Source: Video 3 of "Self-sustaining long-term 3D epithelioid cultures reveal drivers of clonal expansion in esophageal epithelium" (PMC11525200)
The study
The authors develop "epithelioids", layered sheets of primary epithelial cells grown from tissue explants on permeable membrane inserts, and test how their cells behave and compete.

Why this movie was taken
It is part of the basic description of cell behaviour in confluent mouse esophageal epithelioids. Cells come from Rosa26-M2rtTA/TetO-H2BGFP mice; five days of doxycycline induced H2BGFP, a fluorescent histone that marks nuclei. The culture is in reduced growth factor medium (mFAD), with no other treatment stated. Single panel: each frame is a projection of a 32-plane confocal z-stack. Colour shows height, not different markers: blue is the basal layer, green the suprabasal layers above it, red the top of the culture. One stack every 25 min; printed clock (hh:mm) from 00:00 to 39:35. Scale bar 20 µm. A small yellow square lies on a blue nucleus in the first frame; the paper does not explain it.

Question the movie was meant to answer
What do individual cells in the epithelioid, particularly in the basal layer, do over about 40 h?

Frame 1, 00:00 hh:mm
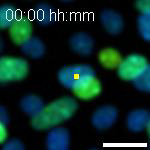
This epithelioid is a living, layered sheet of mouse esophageal keratinocytes. In esophageal epithelium, proliferation is confined to the basal layer: progenitors divide there, and each daughter either stays basal or commits to differentiation, detaches from the substrate and moves up, eventually to be shed. Because departures free space for new cells, division and exit must balance. H2BGFP incorporates into chromatin, so it shows nuclear position, shape and mitotic chromosomes, while cytoplasm and cell borders stay dark. With height encoded, the movie can follow whether each basal cell divides, stays or stratifies over about 40 h.

At the start the culture is already stratified. Basal nuclei, mostly compact ovals about 10 µm across, are spread through the field, and suprabasal nuclei lie above them, some overlapping basal neighbours in projection. One suprabasal nucleus is strongly elongated, perhaps from flattening during differentiation, whereas a small round one sits somewhat higher. No nucleus here is at the very top. Bright foci in several nuclei are probably mouse heterochromatin. I see no condensed mitotic plate or separating chromosomes, so these cells appear to be in interphase or differentiated. The marked basal nucleus, broader than most and partly covered by a suprabasal one, is probably the cell chosen for tracking; its fate is still open.

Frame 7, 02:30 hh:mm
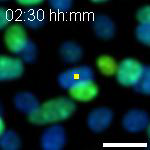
Over these two and a half hours the cells shift position within an intact sheet, and I see none dividing, stratifying or leaving. The marked nucleus stays basal and in interphase; its brief change in height reading is shared by basal neighbours, so it is not an ascent. It remains centred while its surroundings move, which supports the idea that the view follows this cell and makes other movements relative to it.

Basal and suprabasal nuclei on the same side move steadily a few micrometres in similar directions, and one basal neighbour closes in by about 4 µm. Keratinocytes are joined by desmosomes and adherens junctions, so the layers are probably carried along together. The coupling is not rigid, though: the suprabasal nucleus over the marked cell has slid partly off it, and another has become rounder. At the right, basal signal under that rounder nucleus may be two overlapping nuclei; without visible mitotic chromosomes, I would not call it a division.

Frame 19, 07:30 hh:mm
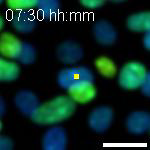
The layers are now slipping past each other: differentiating cells move over basal cells that stay nearly in place, which weakens my earlier suggestion that the layers are carried along together. At the left, a suprabasal nucleus slides about 3 µm off its basal neighbour over five hours, while that neighbour hardly shifts. At the upper right, a suprabasal nucleus extends inward as the basal nucleus beside it moves outward. Such slow sliding probably reflects continual remodelling of desmosomes and adherens junctions between layers, although pressure from cells outside the view could also drive it.

The marked cell stays basal and in interphase, still partly covered by the same suprabasal nucleus, whose slide has largely stopped. Suprabasal nuclei keep changing shape: the small high one narrows, while the elongated one shortens slightly, so flattening is not simply progressive here. Height readings fluctuate across many nuclei together, so I see no ascent. No nucleus divides or disappears from within the view.

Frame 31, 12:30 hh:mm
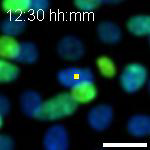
The basal layer keeps rearranging without visible division or exit. Over five hours one basal cell at the upper left moves roughly 5 µm outward, another at the lower left moves about 2 µm inward beneath the elongated suprabasal nucleus, and the two at the right edge are carried largely out of view. Neighbours going different ways suggests local exchange of space, although motion of the marked cell, on which the view is centred, could contribute.

The rounded suprabasal nucleus on the right now reads lower on one side, while its other side stays suprabasal. Basal readings also dropped, so part of this is shared drift, but the uneven change suggests that the nucleus has tilted or that a basal nucleus lies beneath it. I would not call it a return to the basal layer; it may simply be only just suprabasal.

The marked cell remains basal and broad, with no condensed chromosomes, still in contact in projection with the suprabasal nucleus over its edge.

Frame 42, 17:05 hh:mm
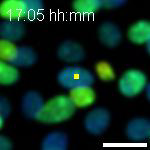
The marked cell is probably moving through the basal layer, since it stays at the centre of the view while most basal and suprabasal neighbours shift about 2 µm in a common direction. The basal nucleus ahead comes closer and the one behind falls back, as expected if adhesions are remodelled to let one cell pass between others; a lower-left basal neighbour hardly follows the shift. The suprabasal nucleus has now slid almost clear, exposing a broad, smooth basal oval that is still in interphase.

Suprabasal nuclei keep changing shape: the elongated one becomes shorter and plumper, while the small high one shortens and remains the highest here. That may be compaction during terminal differentiation, but tilting could look the same. Basal and suprabasal readings all rise together, mostly late, so this is not coordinated stratification. The rounded nucleus on the right again reads mainly suprabasal, with one low side, which argues against a return to the basal layer. I see no division or loss.

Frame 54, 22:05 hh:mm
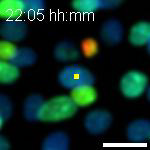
A differentiating cell is moving into the top of the culture, the clearest upward step so far. The small, compact suprabasal nucleus, already the highest here, reads higher from 18:20, then shifts about 10 µm sideways between 18:45 and 19:35 and stays near the top. Basal readings and the rounded suprabasal nucleus on the right drop early in this period, so shared drift cannot explain the rise. The abrupt jump, followed by hours of near-stillness, suggests that it may have lost its remaining attachments, perhaps through desmosome breakdown late in differentiation, and was pushed up or settled in a new position. The study's companion videos class nuclei at this height as shedding cells, so this is probably an early step of shedding, but the nucleus is still present, and a dying cell being expelled could look similar.

The marked cell stays basal and in interphase, and its neighbours barely shift, so its lateral movement has paused. The basal nucleus above it gains a faint, higher-reading patch on one side, perhaps tilt or overlap rather than stratification. I see no division.

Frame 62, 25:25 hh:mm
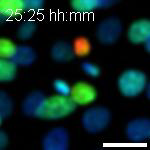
Two basal progenitors divide about 25 min apart, the first divisions here. The marked cell's nucleus still has an oval outline at 24:35, though one end has dimmed; by 25:00 its chromatin is a narrow bright bar, a metaphase plate seen edge-on. By 25:25 two condensed chromosome sets lie about 15 µm apart, perpendicular to the plate, so cohesin has been cleaved and the spindle has pulled the chromatids apart. Compaction explains the brighter H2BGFP. The broad nucleus may in hindsight have reflected growth through S/G2, although it did not widen further just before mitosis.

Both sets stay at roughly basal height, so the cell divides within the sheet. The slightly higher reading may come from mitotic rounding. This orientation does not tell us whether the daughters will remain basal or stratify.

The basal cell at the upper left divides one step earlier. Its rounded nucleus at 24:10 has become a bright, plate-like bar at 24:35, and at 25:00 two roughly parallel bars lie about 12 µm apart, one of them partly hidden beside an overlying suprabasal nucleus at the edge of the view. By 25:25 the clearer daughter has widened and dimmed, as its chromatin decondenses. The topmost cell is still present after a small sideways shift, not yet shed.

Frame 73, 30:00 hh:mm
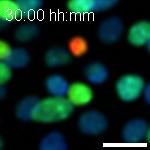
Both daughters of the marked cell have completed nuclear reassembly and remain at basal height, so the division has, for now, replaced one basal nucleus with two. By 26:15 the bright chromosome bars have become larger, dimmer, rounded nuclei, as expected when chromatin decondenses inside a new nuclear envelope. The H2BGFP spreads through a larger volume, so the dimming need not mean histone loss. Cytokinesis is likely but unseen, because cell borders are unlabelled. The clearer daughter of the upper-left division also reopens its chromatin and stays basal.

The fast phase is over within 50 minutes; afterwards the daughters drift apart slowly, from about 16 to 19 µm. That probably reflects respreading and re-anchoring on the substrate. Basal neighbours on the left and below shift outward about 2 µm, perhaps making room, though overlying cells move similarly and shared drift is possible. One daughter's uneven height reading settles toward basal, so it is not stratifying.

The dim basal nucleus beside the topmost cell elongates and reads somewhat higher, but this fluctuates, so departure is unproven. The topmost cell is still not shed.

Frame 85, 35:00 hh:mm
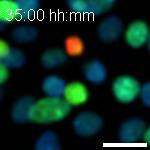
The two daughters stay in interphase in the basal layer, probably in G1: ten hours after division neither has stratified, so both still count as basal cells, though either may already be committed to leave. Their nuclei remain compact, smaller than most basal neighbours, and neither changes its projected area clearly over these five hours, so regrowth is not yet evident. Their separation has nearly plateaued, from about 19 to 20 µm, so the respreading suggested earlier is largely over.

Most neighbours, from basal to topmost, drift together by about 1.5 to 2 µm, whereas the upper daughter and the basal cell beyond it lag. The layers are therefore moving more coherently than during the earlier slippage, although whole-view drift could contribute.

At the upper edge, a bright suprabasal nucleus largely disappears between 34:10 and 34:35, leaving dimmer, lower signal; it may have slid out of view or been lost. The topmost cell stays attached or wedged at the surface, and the dim basal nucleus beside it only fluctuates in height, so its departure remains unproven.

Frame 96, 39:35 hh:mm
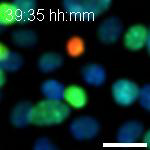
The two daughters end the movie still in the basal layer, about 14 h after their chromosomes separated. Neither shows mitotic chromosomes, so they are in interphase, probably G1. Their spacing stays near 20 µm, so separation has stopped; both nuclei remain compact, with no clear regrowth yet. In mouse esophagus, most divisions are estimated to give one daughter that divides again and one that differentiates, and only about 56–65% of basal cells are progenitors, the rest being committed cells yet to leave (PMC7080751). Two basal daughters at 14 h therefore do not show which outcome this is.

The epithelioid otherwise drifts coherently by about 2 µm, though the topmost nucleus lags and pulls about 2 µm away from the dim basal nucleus beside it, suggesting little attachment to the cells below. It has stayed near the top for some 20 h, so a cell can reach the surface long before it disappears from it; height alone cannot say whether it is still attached. Basal and suprabasal readings fall and recover together, so the rounded nucleus at the right has not descended. I see no new division or confirmed basal exit, so this small view cannot show division–loss balance.

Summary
The basal progenitors renew the epithelioid, while differentiating cells above them move and reshape within a connected but fluid sheet. From 00:00 to about 24:00 the marked basal cell stayed in interphase as neighbours rearranged by micrometres and the layers slipped past each other, probably through remodelling of adhesions. From about 18:20 a small, already high suprabasal nucleus rose further, and between 18:45 and 19:35 it jumped sideways by about 10 µm. The study's companion videos class nuclei at this height as shedding cells, but it was still there at 39:35.

The marked cell was an oval nucleus at 24:35, in metaphase at 25:00, and had separated chromosomes by 25:25. Two daughter nuclei had re-formed by 26:15, moved to about 20 µm apart, and remained basal to the end. A second basal cell, at the upper left, divided one step earlier, with a plate-like bar at 24:35 and two bars at 25:00. No basal cell visibly left its layer, although nuclei crossing the edge could not be followed. Division must balance loss to keep such tissue stable, but this small field cannot show that balance.

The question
The movie answers this partly. Over about 40 h, basal cells spend most of their time in interphase, shifting among neighbours, and two of them divide quickly within the layer. The marked cell shows this clearly: a single broad nucleus through 24:35, metaphase at 25:00, separated chromosomes at 25:25, and two basal nuclei from 26:15 to 39:35. A differentiating cell's move to the surface is also clear, comparing 07:30 with 22:05.

No basal cell's stratification is confirmed, the topmost cell is not seen to detach, and the daughters' fates remain open, because a basal position at 14 h does not distinguish a progenitor from a committed cell. Two divisions in a small field give no rates or fate proportions, and cell borders are unlabelled.

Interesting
1. The topmost cell stays for some 20 h after its rise, and in a companion field (Video 4) a surface nucleus remains for about 30 h, so reaching the surface and disappearing from it are well separated in time. I am confident that they stay, but not why; they could be cornifying cells still attached, or dead cells lying on the surface. Imaging a membrane marker with a caspase reporter, alongside desmosome markers and gentle washing, would separate these.

2. The daughter nuclei, each about 9 µm across, have not clearly enlarged 14 h after division; their mother's was about 15 µm long. A long G1 would be unsurprising, since mouse esophageal progenitors divide about 2.9 times a week in vivo (PMC7080751), but early cell-cycle exit before differentiation is equally possible. My confidence is low, because projected size ignores nuclear height. A FUCCI reporter, nuclear volumes and longer tracking would test it.

3. The two divisions fall about 25 min apart, nearly 40 µm from each other. In companion Videos 4 and 5, whose height readings fluctuate in step with this movie's, so they probably come from the same run, the mitoses I could see also fall between about 22:30 and 28:20, with none evident before or after. This hints at partial synchrony across the culture rather than a purely local signal. The cause is a guess: a medium change or handling before imaging, or the circadian clock, which controls S-phase timing in mouse epidermis (PMC10128966). I am fairly confident of the clustering but these are three small fields. Counting mitoses over many fields and several days, with the time of the medium change varied, would test it.

